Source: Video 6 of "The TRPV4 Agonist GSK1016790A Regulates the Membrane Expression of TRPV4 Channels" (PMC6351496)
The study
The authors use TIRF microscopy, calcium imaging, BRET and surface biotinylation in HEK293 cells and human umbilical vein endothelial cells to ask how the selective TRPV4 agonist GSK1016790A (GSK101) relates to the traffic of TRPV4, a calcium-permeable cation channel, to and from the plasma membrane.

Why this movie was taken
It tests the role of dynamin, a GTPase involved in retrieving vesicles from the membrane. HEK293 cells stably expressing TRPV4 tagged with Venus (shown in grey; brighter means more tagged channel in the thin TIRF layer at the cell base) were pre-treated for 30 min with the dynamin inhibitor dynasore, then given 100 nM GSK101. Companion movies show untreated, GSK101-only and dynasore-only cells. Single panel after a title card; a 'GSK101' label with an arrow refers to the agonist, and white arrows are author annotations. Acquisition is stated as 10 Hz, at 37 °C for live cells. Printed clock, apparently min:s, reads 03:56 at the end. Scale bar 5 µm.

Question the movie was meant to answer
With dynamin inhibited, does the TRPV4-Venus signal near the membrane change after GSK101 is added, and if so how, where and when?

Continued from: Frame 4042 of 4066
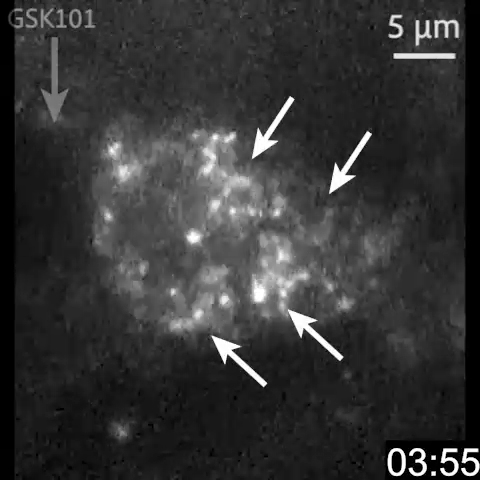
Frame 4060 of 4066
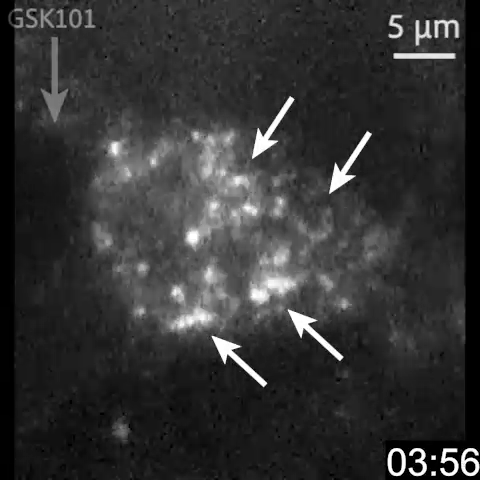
In its last second or so, the cell draws TRPV4-Venus along its lower margin into two compact, elongated clusters. By the lower right arrow, the branch beside the lower node thickens into a bright bar that joins it. At the lower edge, loose puncta line up into a bar about 3-4 µm long, close to where a short bar formed at 00:11. Tubular endosomes or carriers gathering on a shared track would explain both, though local settling of the cell edge could contribute.

The central punctum extends a short tail without leaving its place, as a tethered endosome sending out a tubule might. A spot above and to its right flares and quickly shrinks without a visible halo, so fusion is not shown. The upper branched chain loosens, offsetting the lower gains.

The recording therefore ends with local redistribution after GSK101 under dynasore. The lower arrowed sites gain signal transiently, the two upper ones have lost share, and the balance between puncta and dim membrane signal is the same as at the start. Because the display is stretched image by image, neither a gain nor a loss for the whole base can be read directly, and net membrane insertion remains unproven.

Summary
TRPV4 is a calcium-permeable channel whose surface number depends on vesicle delivery and endocytic retrieval, the latter often needing dynamin. In this dynasore-treated cell, TRPV4-Venus already occupied the base at 00:00 as puncta, patches and a dimmer, more even signal. The GSK101 label was on by 00:01, and the first 15 s brought only local gains and losses.

A punctum in the left half of the cell sharpened at 00:11, strengthened to about 01:15, and at 02:13–02:14 ran about 1.2 µm to the central base at roughly 1 µm/s. It stayed there, brighter, to 03:56, making it the most durable local gain. A second spot inside the left margin was established after about 02:05. Meanwhile the upper arrowed bar lost at least a quarter of its relative signal, mostly after 01:00, and the tapered right end fell from about 20% to 15% of the base signal. Left-margin sites filled and emptied within seconds, and clusters by the lower arrows alternated between spots, chains and strands, ending as two bars along the lower margin.

Tethered or recycling carriers and tubular endosomes probably explain this pattern. Traffic near the membrane clearly continued under dynasore.

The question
Partly. After GSK101, TRPV4-Venus was redistributed: it gained locally at the centre and left side, came and went at the lower arrows, and declined at the two upper ones. The footprint was stable, and the balance between puncta and dim signal did not change.

The level of the whole base cannot be read directly, because each image appears stretched to its own brightest spot; the cell-free surround about doubles in brightness on screen. If that surround was really constant, the cell faded to about 70% by one minute and 45% by the end. That resembles the dynasore-only companion (about 83% and 55% at the same times) and is slower than the GSK101-only cell, which fell to about 43% within 30 s. This fits dynasore blunting an agonist-driven loss, and shows no net recruitment. But these are single cells, bleaching is unmeasured, and the GSK101-only cell also blurs, so focus or lift-off may contribute.

Brightening without outward spread does not prove or exclude insertion; the authors label both partial and complete fusion in a companion movie. Less than 1 s precedes the label, so no change can be tied firmly to the agonist.

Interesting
First, one compartment stays put for two minutes, runs 1.2 µm in little more than a second without breaking up, and stops again. This looks like motor transport between two tethers. I am confident of the movement, less so of the mechanism. Nocodazole, with Rab11 and microtubule markers, would test it, and two-depth TIRF would show whether it docks closer after arrival.

Second, the much slower loss here than with GSK101 alone suggests that agonist-driven removal may need dynamin. In HeLa cells, GSK101 causes an immediate, sustained fall in surface TRPV4 [PMC3038856]. Confidence is low. Unscaled intensities from many cells, a bleaching control and dominant-negative dynamin are needed, since dynasore also reduces membrane cholesterol independently of dynamin [PMC4396812].

Third, TRPV4-Venus forms strands about 3 µm long (02:59, 03:52) and late marginal bars (03:56). These could be tubular endosomes, perhaps favoured by impaired scission, or vesicles on a track. Confidence is low, since untreated cells may form them too. Super-resolution imaging with endosome markers would help.

